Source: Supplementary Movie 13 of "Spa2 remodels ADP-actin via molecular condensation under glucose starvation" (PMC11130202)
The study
The authors ask how actin is reorganised when budding yeast is starved of glucose, and test purified fragments of Spa2, a polarisome scaffold protein, on actin in different nucleotide states (ATP, ADP, ADP-Pi).

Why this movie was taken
It is the ATP-actin part of a set of polymerization assays. There are no cells. Purified rabbit muscle actin monomers (0.5 µM ATP-actin, 10% labelled with Oregon Green 488, 0.5% with biotin) are imaged by TIRF microscopy, which shows fluorescent actin near the coverslip, in greyscale; Spa2 itself is not seen. Four panels, left to right: ATP-actin alone; with Spa2 residues 1-535; with residues 281-535; with residues 1-281 (the predicted disordered region), each fragment at 10 nM. Frames are 5 s apart for 10 min; the printed clock is min:s. Scale bar 2 µm according to the movie legend. Background brightness differs between panels.

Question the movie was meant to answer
Does any Spa2 fragment change how many filaments form from ATP-actin, or how fast they grow, compared with actin alone?

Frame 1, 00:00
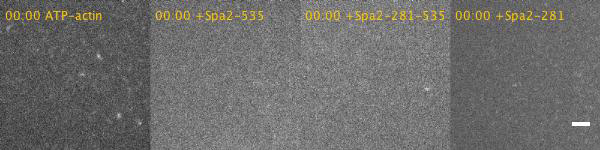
Actin monomers carrying ATP are about to assemble into filaments, and the system is still almost entirely monomeric. Spontaneous nucleation is the slow step, because actin dimers and trimers fall apart easily. Once a nucleus survives, elongation is favourable. From published rate constants, 0.5 µM ATP-actin is well above the barbed-end critical concentration (about 0.1 µM) but near that of the pointed end, so growth should be mostly from barbed ends, at roughly 4-5 subunits per second, or 0.7 µm per minute. Subunits hydrolyse their ATP and later release phosphate after joining. The sparse biotin presumably tethers filaments to the coverslip.

The assay separates two possible actions of Spa2: a fragment that stabilises nuclei would give more filaments, whereas one acting on ends would change how fast each lengthens.

At 00:00 no panel contains a clearly elongated filament. Free labelled monomers diffuse too fast to resolve and contribute to the diffuse haze. Actin alone shows a few compact spots, 281-535 shows one, 1-281 at most a faint one, and 1-535 none clearly. These may be short filaments or stuck aggregates; only growth will tell. The brighter haze with 1-535 and 281-535 could hide faint seeds, so these counts do not yet show any Spa2 effect.

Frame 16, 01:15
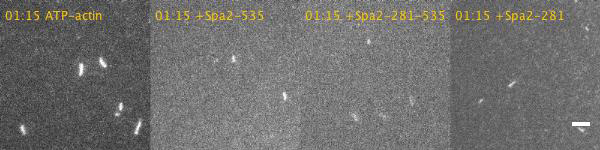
Nuclei have formed and ATP-actin is now elongating. The compact spots seen in actin alone at 00:00 were young filaments rather than inert aggregates, since they have lengthened into rods of roughly 1-1.5 µm, broadly in line with the expected barbed-end rate once blur is allowed for. Several swivel while staying in place, as if held by a single tether. Another filament appears by 00:40 and grows, so nucleation continues alongside elongation, although it may also have formed in solution and then been captured.

One filament in actin alone, intact at 00:40, shows a gap at 00:45-00:50, is a single rod again from 00:55 to 01:10, and shows the gap once more at 01:15. A gap that opens, closes and reopens in the same place is more likely a middle section rising out of the TIRF field than breakage, so no new end need have formed.

With 1-535, filaments become detectable only around 00:40-01:00; 281-535 and 1-281 each show a few short, often fainter ones. No fragment visibly boosts filament number. The apparent lag with 1-535 could reflect few events, haze or a different start time.

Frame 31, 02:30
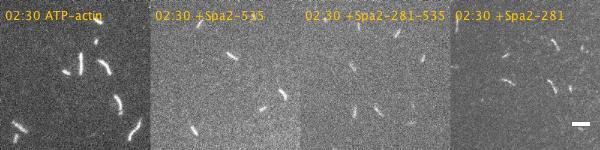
ATP-actin keeps elongating steadily in all four conditions. In actin alone, one well-anchored filament lengthens from about 1.5 to 2.4 µm, roughly 0.7 µm per minute, matching the rate expected for barbed-end addition. Its advancing end does nearly all the growing. The longer filaments now bend between frames, as semiflexible polymers do when thermally agitated and held at few points.

The filament that showed a gap at 01:15 is one continuous rod by 01:25, as expected if its middle section had only left the TIRF field.

Some short filaments appear already about 1 µm long and shift position or vanish between frames. They probably formed in solution and touched down, so surface counts mix nucleation with capture.

Counts are now about nine for actin alone, five with 1-535, and eight or nine, some faint, with 281-535 and 1-281. No fragment clearly promotes nucleation. The few trackable filaments with 1-535 lengthen at about 0.6 µm per minute, so their shorter length reflects a later start and perhaps slightly slower growth.

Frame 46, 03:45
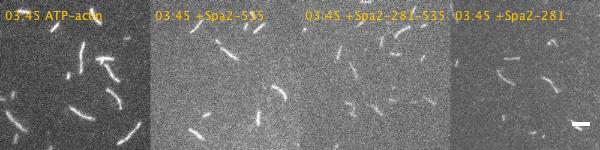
ATP-actin filaments keep lengthening in all four conditions. In actin alone, the straight anchored filament grows from about 2.4 to 3.5 µm at one end while its other end stays put, which fits fast barbed-end addition and a nearly balanced pointed end. Trackable filaments with 281-535 and 1-281 gain a similar amount, about 0.8-1.1 µm, whereas those with 1-535 gain nearer 0.7-0.8 µm. That is a small difference from few filaments.

One newly landed filament in actin alone goes from about 1.4 to 3.1 µm in 50 s, too fast for subunit addition. A separate short piece drifts nearby at 03:10, touches its end at 03:15, is visible just beyond it at 03:20, and from 03:25 one continuous rod spans both through 03:45. This favours end-to-end annealing, although one filament partly outside the TIRF field could look similar. A bright, kinked overlap resolves into crossing, separate filaments, so it was not branching.

Counts rise to roughly 15 for actin alone, 9 with 1-535, 15 with 281-535 and 10 with 1-281. No fragment clearly exceeds the control.

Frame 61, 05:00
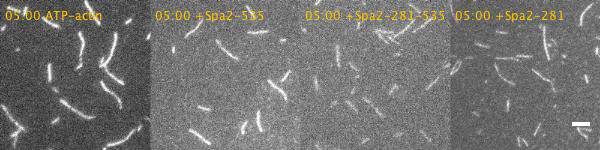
ATP-actin is still elongating without visible slowing, so free monomer is not yet limiting. A well-anchored filament in actin alone extends by about 1.2 µm, mostly at one end. Trackable filaments with 281-535 and 1-281 gain roughly 0.8-1.2 µm; those with 1-535 gain about 0.7-0.8 µm, again slightly less than the control.

The main change is with 1-281, where visible filaments more than double, to about 25. Several arrive already long, including one of about 3 µm that is absent at 04:00 and present at 04:05. They must have grown elsewhere and landed, so this is at least partly capture, not proof of nucleation. Actin alone now has about 19, 1-535 about 12 and 281-535 just over 20, so only 1-281 stands above the control, and by a margin that one field cannot establish.

In actin alone, a short filament meets a longer one end to end around 04:35, parts by 04:50, then looks continuous at 05:00. This may be annealing, but one frame cannot exclude mere contact. With 281-535, several filaments crowd and cross but remain resolvable, so this is not evidence of bundling.

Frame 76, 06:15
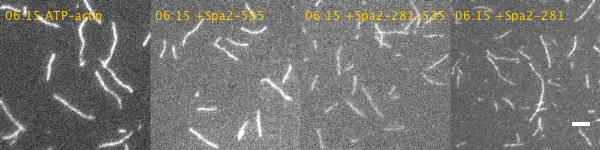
ATP-actin keeps elongating without visible slowing. Isolated filaments gain roughly 0.8-1.3 µm in actin alone, 0.7-0.8 µm with 1-535 and up to 1.2 µm with 281-535. The 1-535 filaments are consistently at the low end. With 1-281, overlap and movement make growth harder to track.

In actin alone, the two filaments that met end to end before 05:00 stay one continuous filament and bend together through 06:15, so they probably annealed. With 1-281, one curved filament of about 7 µm is assembled between 05:50 and 05:55, far too fast for subunit addition: a piece of about 4.5 µm lands with its end at the tip of a shorter filament already there, and the two then swing as one curve through 06:15. The lengths roughly add up, which favours end-to-end joining over overlap; short pieces still cross its lower end. With 281-535, two filaments seem to align end to end around 05:50 but look separate by 06:15, favouring brief contact over annealing.

Counts are roughly 18 for actin alone, 16 with 1-535, 27 with 281-535 and just over 30 with 1-281. Many of the extra filaments are short, and captured ones are among them, so the excess is suggestive but weak evidence for nucleation.

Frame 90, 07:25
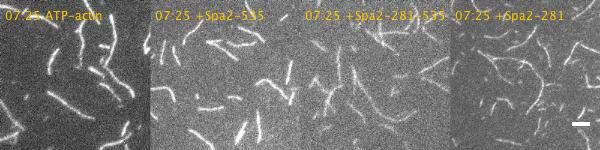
Elongation continues, but breakage and probable joining now also reshape the ATP-actin filaments. In actin alone, one filament, intact at 06:50, is two pieces by 07:00. Their facing ends have shifted sideways and stay apart through 07:25, so this is probably a true break, unlike the transient gap at 01:15. With no Spa2 present, light damage or strain between tethers is likely. A break adds ends without nucleation, yet the newly exposed end of the lower piece does not lengthen by 07:25.

With 281-535, a curved piece lands near the end of a filament of about 4 µm at 06:55, and from 07:00 the two look like one continuous filament, about 9 µm long by 07:25. That favours annealing, though overlap remains possible. With 1-281, the long curved filament swings as one piece; a neighbouring hooked filament meets its upper tip, which makes it look longer at times.

An isolated filament in actin alone gains about 0.9 µm; those with 1-535 gain roughly 0.6-0.8 µm, and with 281-535 roughly 0.6-1.2 µm. New filaments arrive in every condition, several already long, so the higher counts with 281-535 and 1-281 still mix nucleation with capture.

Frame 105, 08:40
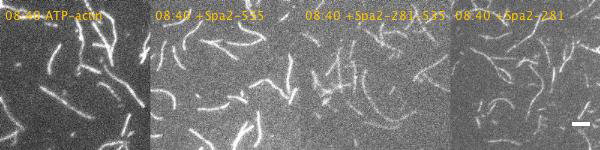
ATP-actin still elongates in every condition without clear slowing, while capture and overlap increasingly shape the filament pattern. An isolated filament in actin alone gains about 0.8 µm from one end while the other stays put; trackable filaments gain roughly 0.6-0.8 µm with 1-535 and about 0.6 µm with 1-281. The 1-535 filaments again grow at the slower end of the range.

In actin alone, the pieces of the broken filament stay apart. The upper piece lengthens at its far end, the end that was already growing before the break. The lower piece's new end, which should then be a barbed end, has not moved since 07:00. Light damage could have blocked it, or these may have been two abutting filaments after all. Nearby, a filament lands around 07:40 and partly aligns with a longer one. Its visible length roughly doubles between 08:30 and 08:40, too fast for subunit addition, so more of it probably entered the TIRF field or overlapped another filament. The bright Y-shaped contact forms without Spa2, so similar contacts elsewhere do not demonstrate crosslinking.

With 1-281, the hooked neighbour separates from the long curve, which itself remains one continuous filament of about 6-7 µm, supporting end-to-end joining at 05:55. With 281-535, the roughly 9 µm filament swings away from the upright beside it and stays continuous, still favouring annealing.

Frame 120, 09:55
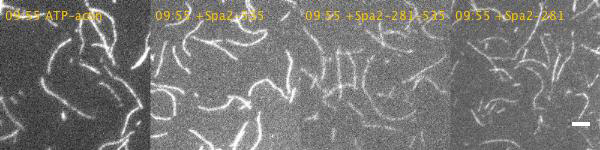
ATP-actin keeps elongating at near its earlier pace to the end of the assay, so monomer is still not clearly limiting. In actin alone, two well-separated filaments gain about 0.9-1.2 µm, mostly at one end each. A short rod near the crossing filaments barely lengthens, and with 1-535 one short filament that landed by 05:15 has only swivelled since, so not every visible end is growing. The upright filament in actin alone loses sight of its lower end by 09:40, through lifting out of the TIRF field, breakage, or bleaching of this older segment, which had already dimmed.

With 1-535, a filament lies parallel to a curved neighbour from about 09:00 and then swings away, so this was not stable bundling. Trackable filaments gain roughly 0.5-0.7 µm, about 0.6 µm per minute against 0.7-0.9 in actin alone. With 281-535, crowded filaments separate into distinct uprights, and the long curve remains traceable.

With 1-281, several short pieces hang beside an arched filament; nucleation, capture and fragmentation could each supply them. Its filament excess therefore remains weak evidence for nucleation. In these single fields, no fragment shows a strong effect on ATP-actin filament number or growth rate; the slightly slower growth with 1-535 is the most consistent difference.

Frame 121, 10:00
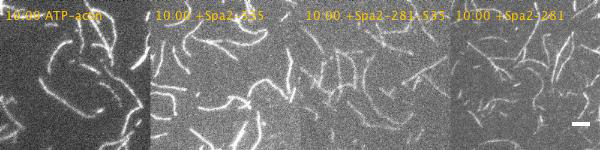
The final 5 s show filament movement rather than measurable assembly: at the expected rate, a barbed end would add only about 0.06 µm. In actin alone, a compact bright filament disappears from below the long curved filament, and a similar piece about 1 µm long appears just beyond that filament's tip. It may be the same mobile filament or a new arrival. A dimmer stretch separates it from the tip, so this is contact or possibly the start of annealing, and one frame cannot decide which.

With 1-535, filaments bend but keep most of their contacts. With 281-535, the uprights and long curve shift, and new overlaps make the curve harder to trace. With 1-281, one mobile short piece moves and dims, while the short pieces beside the arched filament stay where they were, so most are tethered and only some are loosely held.

Nothing here changes the conclusion: at 10 nM, no fragment strongly alters ATP-actin nucleation or elongation in these single fields. The slower growth with 1-535 and the extra short filaments with 281-535 and 1-281 are modest and would need replicates.

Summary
Purified ATP-actin assembles by slow nucleation and then faster elongation, expected mainly at barbed ends. At 00:00 actin alone held a few compact young filaments; the fragment panels showed one or none clearly. By 02:30 short filaments were present in all four conditions, although those with 1-535 became detectable later. Well-anchored filaments in actin alone lengthened mostly at one end by about 0.7-0.9 µm per minute, near the expected rate, without clear slowing through 09:55. Trackable filaments with 281-535 and 1-281 grew at overlapping rates; those with 1-535 grew slightly more slowly, about 0.6 µm per minute. Capture added to the surface population, since some filaments appeared already long, including one of about 3 µm with 1-281 at 04:05. Filaments probably annealed end to end in actin alone (by 05:00, continuous afterwards), with 1-281 (05:55) and with 281-535 (07:00, about 9 µm long). One filament in actin alone probably broke at 07:00, whereas a gap that opened and closed before 01:25 was more likely a section leaving the TIRF field.

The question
Partly answered: no Spa2 fragment at 10 nM strongly changes filament number or growth rate. At 02:30 there were about nine filaments in actin alone, five with 1-535 and eight or nine with each other fragment; at 06:15, about 18, 16, 27 (281-535) and just over 30 (1-281). These excesses, about 1.5- to 1.7-fold, consist largely of short filaments and include captured ones. In the companion ADP-actin movie, also at 10 nM, 1-535 and 281-535 show about two to two and a half times the control's filaments by 02:30 and 1-281 none extra. Here 1-281 is highest and 1-535 lowest, so the same effect is not seen on ATP-actin. Growth with 1-535 is about a quarter slower than in actin alone (roughly 0.6 against 0.8 µm per minute, with little overlap), but filaments in one field share one reaction, so differences in active monomer could explain it. Replicate counts and tracked end rates are needed. ADP-actin and ADP-Pi-actin are not tested in this movie.

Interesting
1. Filaments with 281-535 and 1-281 look fainter than in actin alone (06:15, 10:00). They may lie higher in the TIRF field or carry less dye, or illumination may differ; a direct Spa2 effect is a weak guess. Fixed-exposure intensity measurements across repeated fields, with fragment-free buffer, would test this.

2. Filaments joined end to end in actin alone as well as with 281-535 and 1-281, and the joined filaments then moved as one. I am fairly confident of joining, and its occurrence without Spa2 argues against a specific Spa2 role. Mixing filaments prelabelled in two dyes would reveal annealing and its frequency.

3. After the probable break in actin alone, the upper piece kept growing at its original growing end, but the new end of the lower piece, expected to be barbed, did not lengthen through 09:55. Light damage may have blocked it, or two abutting filaments may have separated; confidence is low. Repeating at lower illumination, with end polarity marked by a second dye, would separate these.

